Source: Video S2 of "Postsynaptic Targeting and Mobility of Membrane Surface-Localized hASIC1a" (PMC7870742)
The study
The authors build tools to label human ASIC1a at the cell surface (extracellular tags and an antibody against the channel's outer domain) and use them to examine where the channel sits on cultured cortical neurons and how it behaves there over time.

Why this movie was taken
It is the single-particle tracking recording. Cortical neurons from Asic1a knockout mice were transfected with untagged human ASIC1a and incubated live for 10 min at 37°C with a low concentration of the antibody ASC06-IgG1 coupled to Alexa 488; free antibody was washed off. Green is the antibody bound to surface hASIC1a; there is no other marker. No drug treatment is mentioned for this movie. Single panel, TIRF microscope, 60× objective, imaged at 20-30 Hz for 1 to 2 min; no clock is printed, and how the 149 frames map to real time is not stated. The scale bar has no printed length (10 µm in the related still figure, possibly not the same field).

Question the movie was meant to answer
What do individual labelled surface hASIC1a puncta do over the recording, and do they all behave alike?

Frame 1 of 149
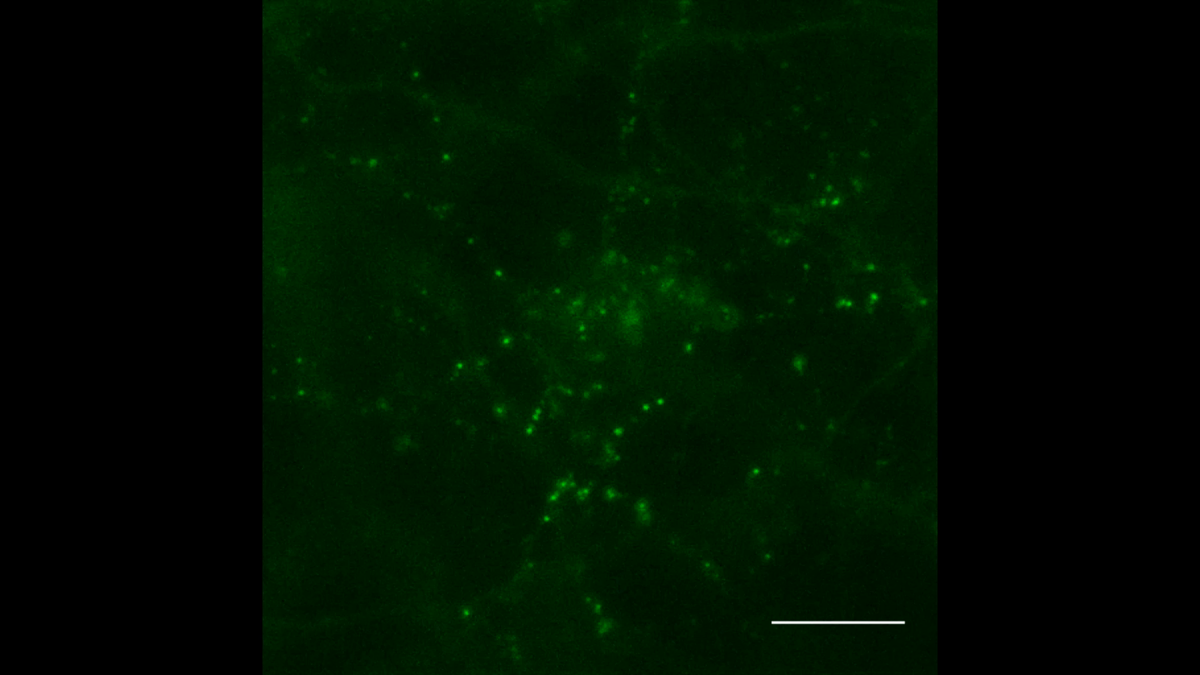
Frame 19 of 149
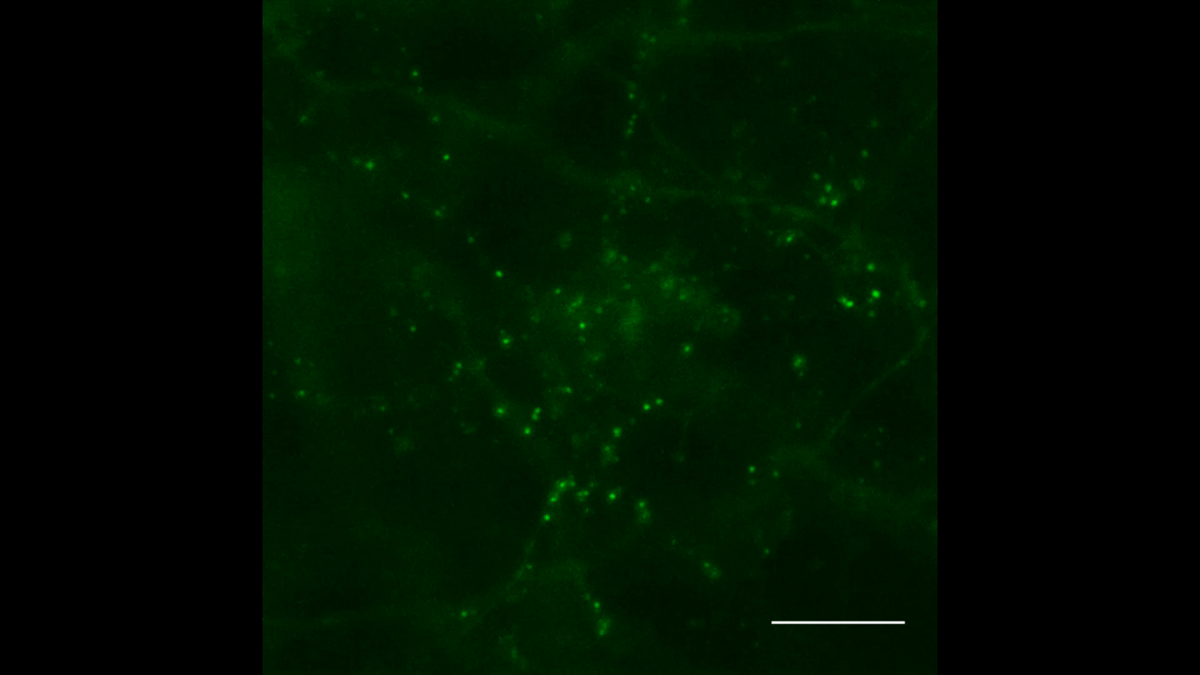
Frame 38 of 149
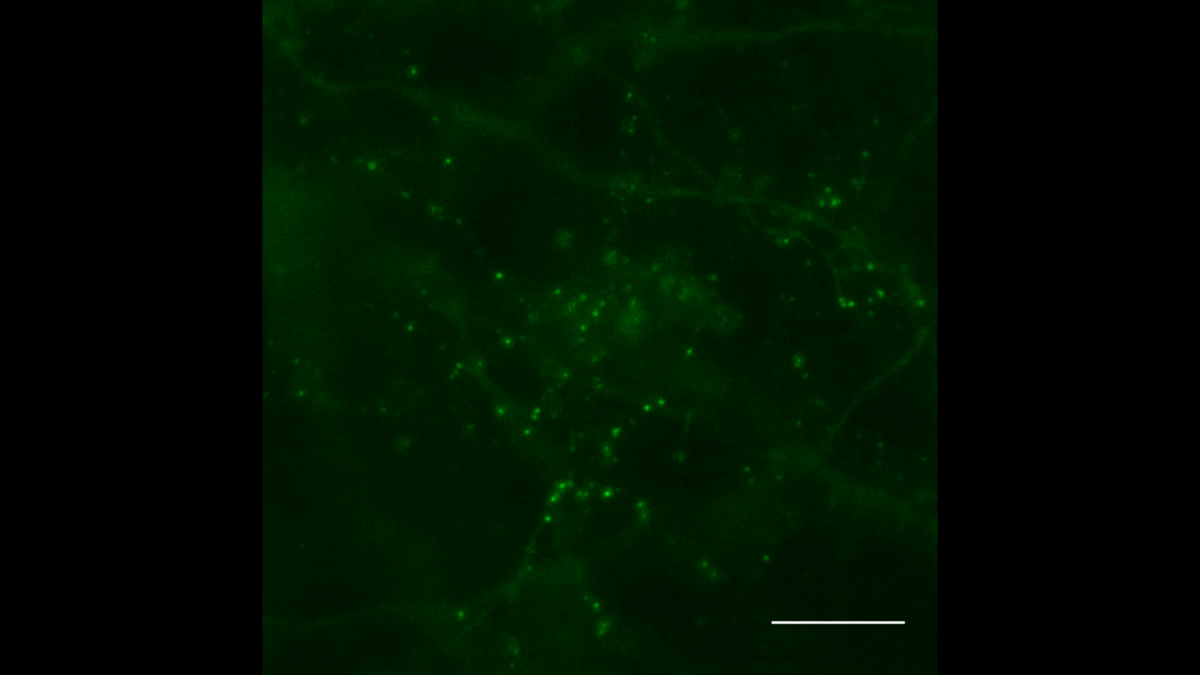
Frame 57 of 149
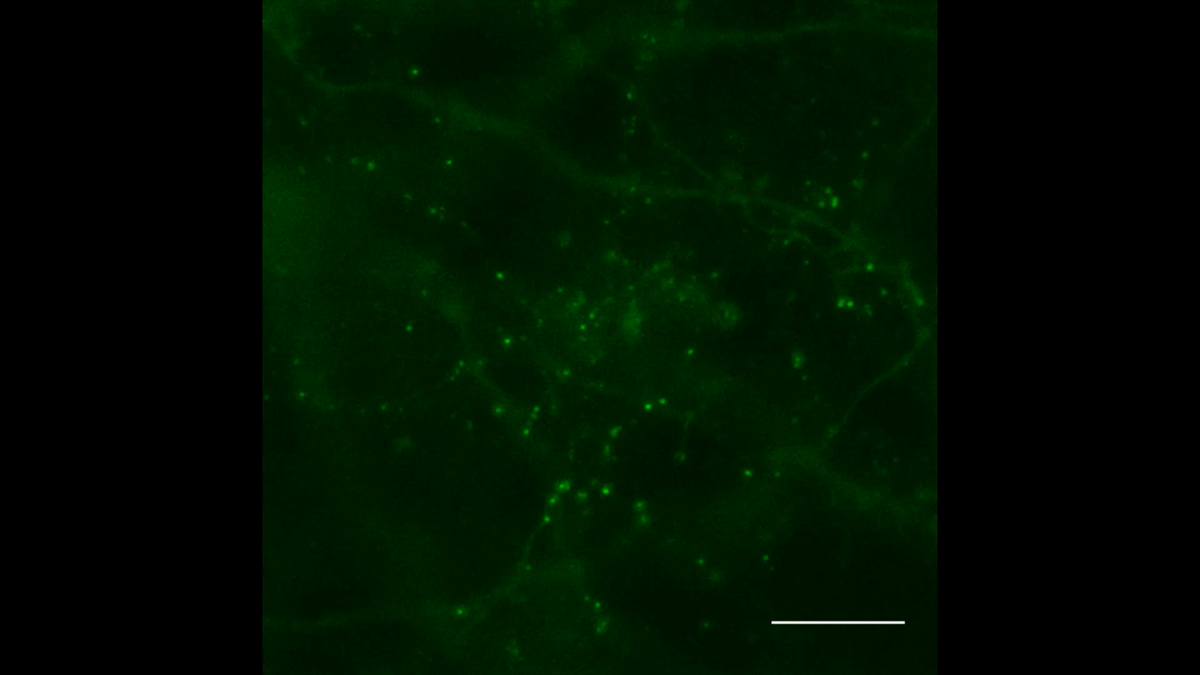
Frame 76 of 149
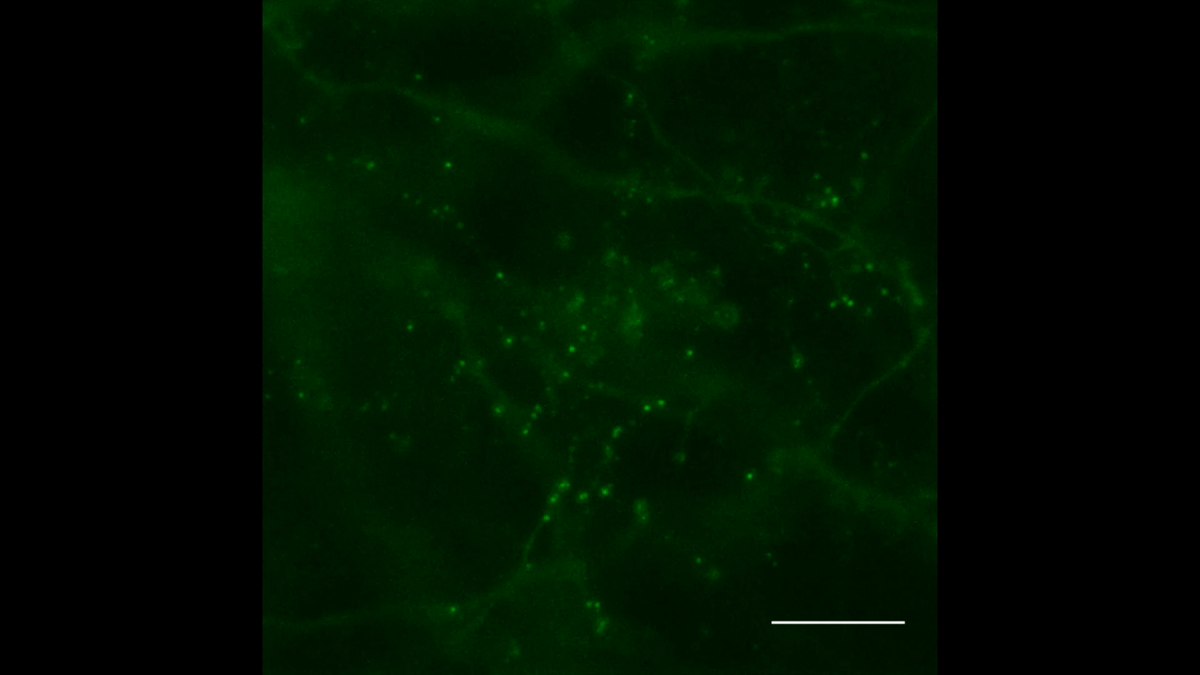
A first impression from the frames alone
One hASIC1a spot appears to split into two dim spots and then rejoin, so an earlier 'fading' was probably division of the signal. Seen: a single bright spot in frames 1 to 22 becomes a dim doublet by about frames 26 to 47, then an oblique elongated spot at 51, then one compact bright spot from 55 onward. The notes treated the first half as fading with little displacement (bleaching or axial movement) and the second half as two dim puncta meeting, without linking them as one site. Inference: these are two halves of one reversible split-and-rejoin cycle. That would suit a cluster of several labelled channels with loosely coupled parts, or an endosome pair that separates and re-docks. Recovery of brightness argues against bleaching. A focus change could add to the dimming but does not readily make two lobes.

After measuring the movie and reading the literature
Two neighbouring spots, not one spot splitting
A bright labelled spot that seemed to split in two and rejoin turns out to have a dimmer spot wandering beside it, and its own fading and brightening cannot be explained by sharing its light with that neighbour.

Limits first: this is one event at one site, the other movie cannot test it, depth was not measured, and where the dim spot was before frame 7 is unresolved.

The spot, at about x 756, y 471, does pass through the stages listed: bright, dim doublet (26-47), oblique (51), compact and brighter from about 55. The description of the start is wrong. A second, dimmer spot is visible from frame 7 and stands well apart in frames 16-25, while the first is still bright. It then approaches and retreats several times, so the movie does not show one split and one rejoining.

The decisive question is whether light passes from one spot to the other. Between frames 16-25 and 31-40 the two are equally far apart (12.5 pixels), yet the bright spot drops from 97 to 53 and the dim one goes from 34 to 28; the sum falls from 131 to 81. An injected split with conserved light was recovered as 127 of 130. One short stretch goes the other way: in frames 26-30 the dim spot rises to 44 as the bright one falls to 73. The gain is small and is lost again by 31-40.

The two also move independently: their steps are uncorrelated and their relative spread is close to the sum of their separate spreads. Tethering is not needed.

The recovery does argue against bleaching alone, as the first reader said. A field-wide focus change is unlikely: of 63 other puncta, none dims and recovers over these frames, and none of 19 within 200 pixels dims by 30%. The spot immediately to the right, a faint one not in that set, does dim by a third but does not recover, so a very local tilt or lift of the membrane remains possible. Small movement in depth within the evanescent field is the simplest cause of the brightness change, but this is inference. Real gain of label at contact is possible and unproven, because the apparent gain depends on the unknown display curve.

Two of my own earlier claims did not survive checking. A shoulder in frames 1-6 is barely above what single spots give, so the dim spot may have emerged from the bright one just then. A count of eight fading-and-recovering puncta included tracker swaps and is withdrawn.

The paper already describes confined local movement of most puncta. Its Fig. 6B shows this field, with the spot outside the traced dendrites and tracked boxes, and its analysis kept only dim dendritic particles. Work on single D2 receptors warns that close approaches of separate molecules are common (PMC5913388). The finding is best treated as ordinary neighbouring particles.

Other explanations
(Not mutually exclusive.) (1) Reversible split and rejoin of one cluster or endosome pair. For: before frame 7 the dim spot is not clearly separate and may have emerged from the bright one; the dim spot gains 10 in f26-30; the pair ends overlapping. Against: no net gain during the fade, sum not conserved, uncorrelated steps. As the explanation of the dimming ~7%; that a small dim particle detached from the bright one around frames 1-7 is left open, ~25%. (2) Bleaching alone. For: field falls ~40% over the movie. Against: recovery to 1.28 of f16-25. ~2%. (3) Shared focus or illumination change. For: the nearest spot also dims by a third. Against: it does not recover; 0 of 19 puncta within 200 px dip. ~5%; a very local tilt or lift of one process cannot be excluded and is a form of the depth reading. (4) Real gain of label at merger. For: rise to 115 coincides with contact. Against: it rises again to 144 with no arrival seen, and an unknown supralinear display could exaggerate the jump. ~15%. (5) Compression. Noise bursts recur every 12 frames; the dim spot persists across them at ~11-30 filtered units against noise SD ~1. ~2%.

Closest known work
Nearest: PMC7870742 (source, opened): same movie, independent local confined motion of puncta; that covers the two-particle reading, and nothing of substance is left as new beyond an undiscussed brightness change in one spot. PMC5913388 (passages opened): D2 receptor tracking, states that incidental approaches within ~220 nm often occur and that only duration separates them from binding; same ambiguity, different receptor, many events. PMC4217495 (passages opened): kiss-and-run receptor exocytosis in neurons under TIRF with repeated brightening at one site; differs because pHluorin reports fusion, Alexa 488 antibody does not. PMC4648588 (passages opened): EGFR free, confined and immobile states with aggregation in clathrin-coated pits; no split-rejoin pair in the passages read.

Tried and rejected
Aperture sum too noisy; replaced by fixed-width fits. Two-spot fits after ~frame 66 swap labels and are not used as separate spots. Candidates (687,347) and (805,360) do not show the sequence. Claim that the dim spot is present from frame 1: dropped after the single-spot control. The 8 of 64 fade-recover count: withdrawn (swaps). Display exponents 0.5-2.2: the resolved sum in f31-40 stays at 0.41-0.71 of f16-25, but the merged value ranges 0.91-1.82, so the merger gain is not relied on. Intermittent companions: 28% of puncta against 6% of random spots at threshold 14; companions were not individually verified. Free Brownian null: 29% stay within 16 px, 8% also end close; it is a weak null because the dim spot is confined. Fab labelling and depth-resolved imaging cannot be run here. Real time per frame unknown, so no rates.

